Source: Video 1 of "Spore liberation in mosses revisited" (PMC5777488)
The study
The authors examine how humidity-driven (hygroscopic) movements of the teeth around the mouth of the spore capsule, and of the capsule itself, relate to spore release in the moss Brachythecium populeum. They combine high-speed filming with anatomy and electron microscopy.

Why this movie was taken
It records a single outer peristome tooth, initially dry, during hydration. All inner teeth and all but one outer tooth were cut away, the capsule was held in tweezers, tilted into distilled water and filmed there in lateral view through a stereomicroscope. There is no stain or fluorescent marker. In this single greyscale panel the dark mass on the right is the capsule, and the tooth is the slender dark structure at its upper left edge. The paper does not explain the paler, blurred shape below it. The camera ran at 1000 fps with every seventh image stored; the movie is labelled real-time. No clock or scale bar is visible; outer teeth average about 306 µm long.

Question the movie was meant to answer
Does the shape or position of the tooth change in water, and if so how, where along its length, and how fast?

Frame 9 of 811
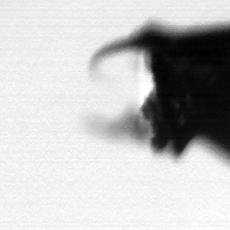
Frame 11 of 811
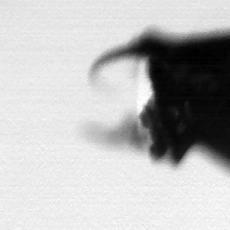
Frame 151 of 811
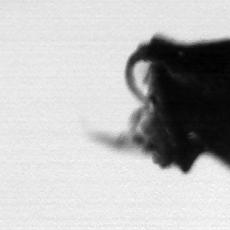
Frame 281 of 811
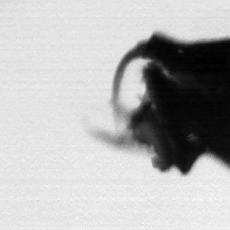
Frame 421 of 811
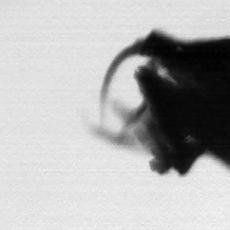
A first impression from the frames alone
Wetting overshoots: the tooth closes into a tight ring and then partly reopens while still in water. Seen: the tooth curls into a ring against the mouth, tightest near frames 93-116, then reopens smoothly and settles by about frame 421-463. A simple two-layer strip that swells to equilibrium would move one way and stop. Inference: plates or sublayers that wet at different rates could give a fast bend that a slower layer partly cancels. In an intact ring this would make a brief, tight shut-off on first wetting, followed by a looser wet posture. A caught tip or capillary pull remain alternatives, but the reopening shows no jump.

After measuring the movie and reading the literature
Wetted moss tooth over-curls, then partly straightens
In the one wetting filmed, a moss capsule tooth curled tightly inward within about a second of the start of the clip and then relaxed over about two more seconds to a wider wet curve, a movement the source paper already reports, plots and explains.

What could not be tested comes first. No movie shows a free tooth being wetted with nothing to touch, and none measures the layers during the first seconds, so the cause stays inferred. The movement itself is seen in one tooth, in one wetting.

That dry, hook-shaped outer tooth of Brachythecium populeum curls inward to a tight ring and then opens part of the way. Its reach beyond the rim falls from about 63 px to 31 px at frame 101-111 and recovers to about 51 px, close to final by frame 377-405. The reversal appears in 18 of 18 tracing settings, is some 60 times the late noise, and has no jump in reach. The base is tightest earlier, near frame 59-71.

One measurement complicates free bending. The base stops tightening at frame 61-75, just when the tip first overlaps remnants at the mouth, and the tooth reopens fastest at frame 223-263, after it has left the mouth remnants. Contact may therefore set how tight the ring becomes. Against contact as the whole story, the tooth keeps moving in for 40 frames after overlap begins, and the base starts to widen while overlap persists. Capsule swelling is a poor rival, because the rim drifts on after the tooth has stopped.

The finding is not new. The source abstract states it, the Results divide it into H-I and H-II with this movie cited, and Figs 2 and 4 draw it. The mechanism, layers swelling at different speeds, is the authors' own hypothesis, credited in part to Steinbrinck and Ingold. Sections show the two layers, and isolated layers take different shapes. However, the authors need the outer layer to swell first, while their isolated inner layer lengthens first; they warn that this measurement is too slow for the first seconds. The movie also runs earlier than their plotted times, for reasons not established.

A part-wet shape could contribute: in Fig. 5 the tip is further down at 80-90% humidity than at 98.6%, although the 70% image breaks the trend and no static shape is as tight as the ring.

The proposed function, a brief tight shut-off and then a looser posture, is not supported. The single intact capsule stays a closed dome when wet, and the authors interpret the transient as scooping spores. None of five other movies can test repetition.

Verdict: a real movement, already reported, plotted and given a mechanism in its source paper. Low interest.

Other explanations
1. Tip contact with remnants limits the curl, or the tip is caught and released: about 13%. For: overlap from about frame 61 to 187; the radius stops falling at frame 61-75; reach reopens fastest at 223-263; radius widens unevenly. Against: reach keeps falling for 40 frames after overlap begins, no jump in reach, radius widens from about frame 75 while overlap persists. Projection cannot prove or exclude touch.
2. Pull by an air-water surface: about 5%. For: bending begins during the shaken entry into water. Against: said to be filmed under water, no meniscus seen on the tooth, reversal lasts about 2 s. Not excluded for the first 30 frames.
3. Rim swelling or tilt: about 3%. Against: rim drift continues to frame 811 while the tooth is steady after about frame 420.
4. The tooth passes through equilibrium shapes of part-wet tissue: about 10%. For: in Fig. 5 the tip is down at 80-90% RH and straighter at 98.6%. Against: 70% RH already looks straighter than 80-90%, so the series is irregular, and no static shape is as tight as the ring.
5. Focus, shake or tracking artefact: about 1%. Against: reach reversal in 18 of 18 settings.

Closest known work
PMC5777488 (opened; source and nearest): same movement, same movie, same two-rate explanation; differs only in proposed function. Nothing in the finding is left as new except the unsupported shut-off idea. PMC11282784 (opened, passages): wetting closes, opens or elongates teeth in three other mosses, explained by microfibril layers; no two-phase overshoot in the passages read. PMC10656297 (opened, passages): telescopic teeth without oscillation; cites Steinbrinck's class of strong oscillatory movement. PMC6303758 (opened, passages): humidity thresholds and direction only. PMC10379676 (not opened, listing): transient bending of gel bilayers. Ingold and Steinbrinck known only through the source paper.

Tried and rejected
One exponential rejected (rms 2.75 against 0.60 px for two), but the two-term fit is degenerate, with amplitudes at or near the bound, so no rates are reported. Two of 18 settings gave unusable radii. A release jump in reach was sought and not found; slopes by interval then showed that basal tightening stops as tip overlap begins, which weakens the free-bending reading. Fig. 5 could be compared only by eye. Playback rate not checked. My first draft contained an unsupported remark about alternative fits; it is withdrawn.

